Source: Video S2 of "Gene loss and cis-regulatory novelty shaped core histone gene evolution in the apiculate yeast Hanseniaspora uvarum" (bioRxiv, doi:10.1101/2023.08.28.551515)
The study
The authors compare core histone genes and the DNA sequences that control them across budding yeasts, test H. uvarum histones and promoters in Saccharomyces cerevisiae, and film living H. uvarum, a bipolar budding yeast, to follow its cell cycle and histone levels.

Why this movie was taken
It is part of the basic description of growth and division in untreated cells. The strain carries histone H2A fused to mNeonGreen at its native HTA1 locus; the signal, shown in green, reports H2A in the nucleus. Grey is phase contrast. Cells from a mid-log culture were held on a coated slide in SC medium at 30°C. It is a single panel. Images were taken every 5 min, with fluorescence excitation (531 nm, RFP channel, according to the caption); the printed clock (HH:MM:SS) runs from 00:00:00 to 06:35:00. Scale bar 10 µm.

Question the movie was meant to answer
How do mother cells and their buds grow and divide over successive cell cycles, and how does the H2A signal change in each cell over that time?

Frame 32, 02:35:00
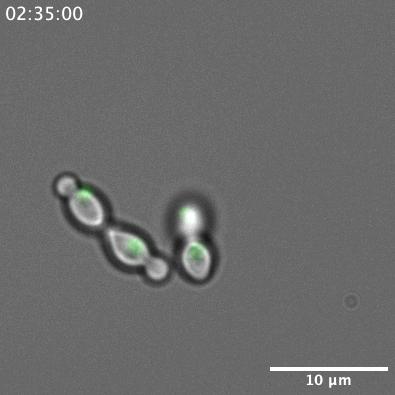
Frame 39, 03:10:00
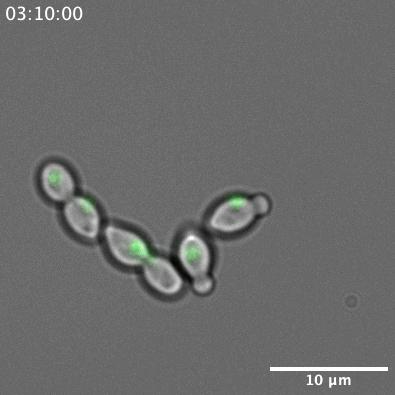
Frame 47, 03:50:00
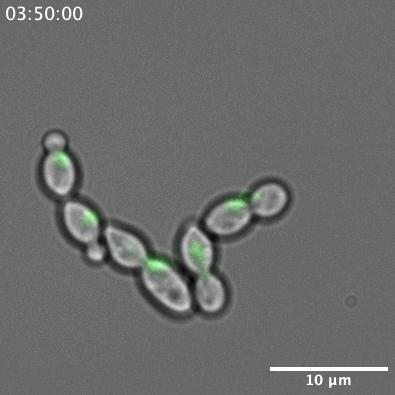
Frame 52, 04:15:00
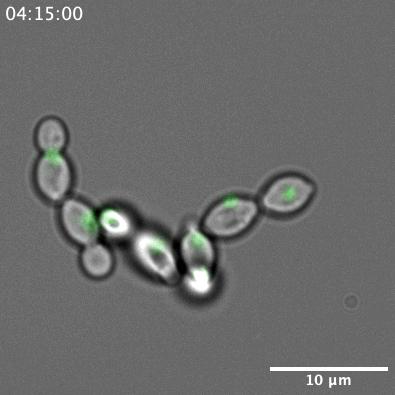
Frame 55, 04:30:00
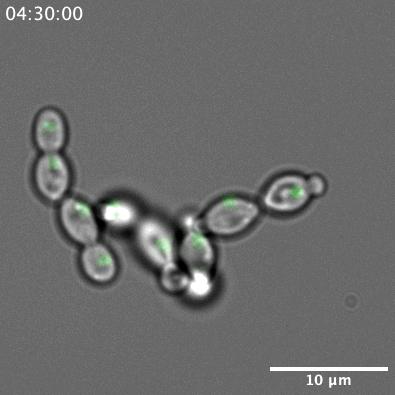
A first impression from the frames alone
An apparently undivided nucleus passes into the bud, waits beside the neck, then divides and sends one set back to the mother. Seen: at 03:05-03:10 the mother's H2A mass tapers into the neck. From 03:30 to 03:50 almost all of it lies in the bud as one bright mass. At 03:55 two similar patches lie one in each cell, and both cells bud and divide again later. Anaphase comes about 100 min after budding, against about 45-60 min in relatives. Inference: a mispositioned spindle was corrected, with no lethal loss or two-nucleus cell visible. This is notable because, as cited in the notes, the lineage lacks MAD1 and MAD2, so some other control, or simply slow mechanics, must have held off division and exit. Other nuclei sit deep in the neck before anaphase (first daughter, 02:00-02:25), so this may be an extreme form of a normal tendency to enter the neck early, somewhat like yeasts that divide the nucleus in the bud. One event only, in one focal plane.

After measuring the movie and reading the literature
A late-dividing yeast nucleus mostly enters the bud
In one untreated Hanseniaspora uvarum cell that divided about 40 minutes late, most of the undivided nucleus moved into the bud and then split about evenly between bud and mother, and seven of seven measured cells released from a drug that blocks DNA copying also had most of the nucleus in the bud before dividing.

A budding yeast must put one set of chromosomes through a narrow neck. In baker's yeast the undivided nucleus waits on the mother's side. The first reader saw one H. uvarum nucleus enter the bud first. That is real, in 1 of 8 divisions measured in this untreated movie.

The founder's third bud appears at about 02:15. The bud-side share of H2A signal is near zero until 03:00, climbs through 0.34 and 0.49, and stays at 0.77-0.84 from 03:30 to 03:50. Total signal is steady during the wait. In the next frame two near-equal masses lie in mother and bud, 10.8 and 11.0 thousand units. The earlier single mass held more signal than both together afterwards, so a second set was not hidden. About a fifth stays on the mother's side as tail or blur. Seven other divisions show at most a partial dip into the neck.

Reading this as a positioning error corrected by a checkpoint is less well supported. In Video S3, after hydroxyurea, 7 of 7 measured cells had most of the nucleus bud-side before dividing, 6 of them at 0.79 or more, and then split about evenly. A simpler account is that a late nucleus keeps being drawn forward.

Several things limit that. I chose those seven by eye; two further cells seem to keep the nucleus in the mother beside a small bud, so delay alone is not enough. Two cells slipped back before advancing, one reached only 0.64, one looks damaged afterwards, and an untreated cell taking about 70 min showed only 0.24. The waiting nucleus in S2 also carried more H2A than usual. I did not measure delay against share, nor the drug-free second divisions in S3. No spindle is labelled, so a stalled early anaphase is possible, and cause and force are untested. The authors note mild phototoxicity at this light dose.

The paper shows related frames and a kymograph with a moving nucleus, but I found no comment on bud entry. Its Fig. 5H lists Bfa1, a position-checkpoint gene, as lost along with Mad1/Mad2.

The kind of event is known. Baker's yeast delayed by a DNA-damaging drug moves its nucleus across the neck, needing dynein; basidiomycete yeasts routinely divide the nucleus in the bud and send one back. What remains is a new species, more complete entry, and an even split followed in single cells. It is a modest, testable lead.

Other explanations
1. Mispositioned spindle held and corrected by a position checkpoint (first reader): about 0.1. For: long wait, successful recovery. Against: the mass is undivided and at the neck during the wait; Fig. 5H lists Bfa1 as lost; similar entry in 7 of 7 measured S3 cells. Orientation cannot be seen without a spindle marker, so not excluded.
2. Slow or stalled anaphase already begun: about 0.15. For: 16-23% stays on the mother side; c1 and c2 in S3 show mass on both sides. Against: the share is steady near 0.8, not near 0.5, then an even split inside one 5-min step. Metaphase and early anaphase cannot be separated here.
3. DNA or light damage, with the S2 cell and S3 cells sharing a damage response: about 0.1 as a distinct account; it overlaps with the main one, as damage may be the source of the delay. No damage marker.
4. Half the chromatin hidden out of focus in the mother: below 0.05. The single mass (26-27 thousand) exceeds the sum of both halves afterwards (21.8 thousand).
5. Overlay shift or saturation: below 0.03. Neighbouring nuclei stay in place; at most 2 clipped pixels.
6. A bud-first programme in every cycle: against, 7 of 7 other measured S2 divisions showed no net entry.

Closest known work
Nearest: PMC4572706 (opened, passages). S. cerevisiae delayed before anaphase by the DNA-damaging drug KP1019: about 65% of large-budded cells show the nucleus migrating across the neck into the daughter, about 5% without DYN1. Same: delay with an undivided nucleus crossing the neck. Left as new: the species, mostly full entry rather than bow-tie, and entry, wait and even split followed in single living cells.
PMC12584667 (opened, passages): basidiomycete yeasts routinely move the nucleus to the bud, divide it there and return one; it says nuclei only in the daughter are not observed in ascomycetous yeasts. Same: sequence. Differs: routine there, tied to late division here, and a tail or blur stays in the mother.
PMC5584168 (opened, passages): cites pre-anaphase spindles oscillating across the neck in S. cerevisiae kar9 mutants under dynein. Differs: mutant, back and forth.
PMC5626484 (opened, passages): Ogataea polymorpha keeps the pre-anaphase nucleus central in the mother. Opposite bias.
PMC6528967 (opened, passages): loss of MAD1, MAD2 and the DASH complex in this lineage; no passage found on nuclear position.
PMC3004881 (search abstract only): spindle position checkpoint.

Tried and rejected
Hidden chromatin in the mother: rejected by signal totals. Saturation: at most 2 clipped pixels. Overlay shift: neighbours unaffected. 'Unique event': rejected, similar entry in S3. First S3 crops lost cells to drift and were redone with drift correction. The automatic neck line fails on small or blurred buds (S3 c7 at f1-3, several frames of), and values after S3 cells leave the box are meaningless; discarded after viewing overlays. c6 and c4 have partly out-of-focus buds and are weaker. My earlier wording 'one way' was too strong and is withdrawn. S3 clock times are not used for durations because Fig. 5E puts first divisions near 1 h, earlier than in the cells followed. Not run, for lack of calls: delay versus share per cell, S3 second divisions, measurement of c5 and c8.

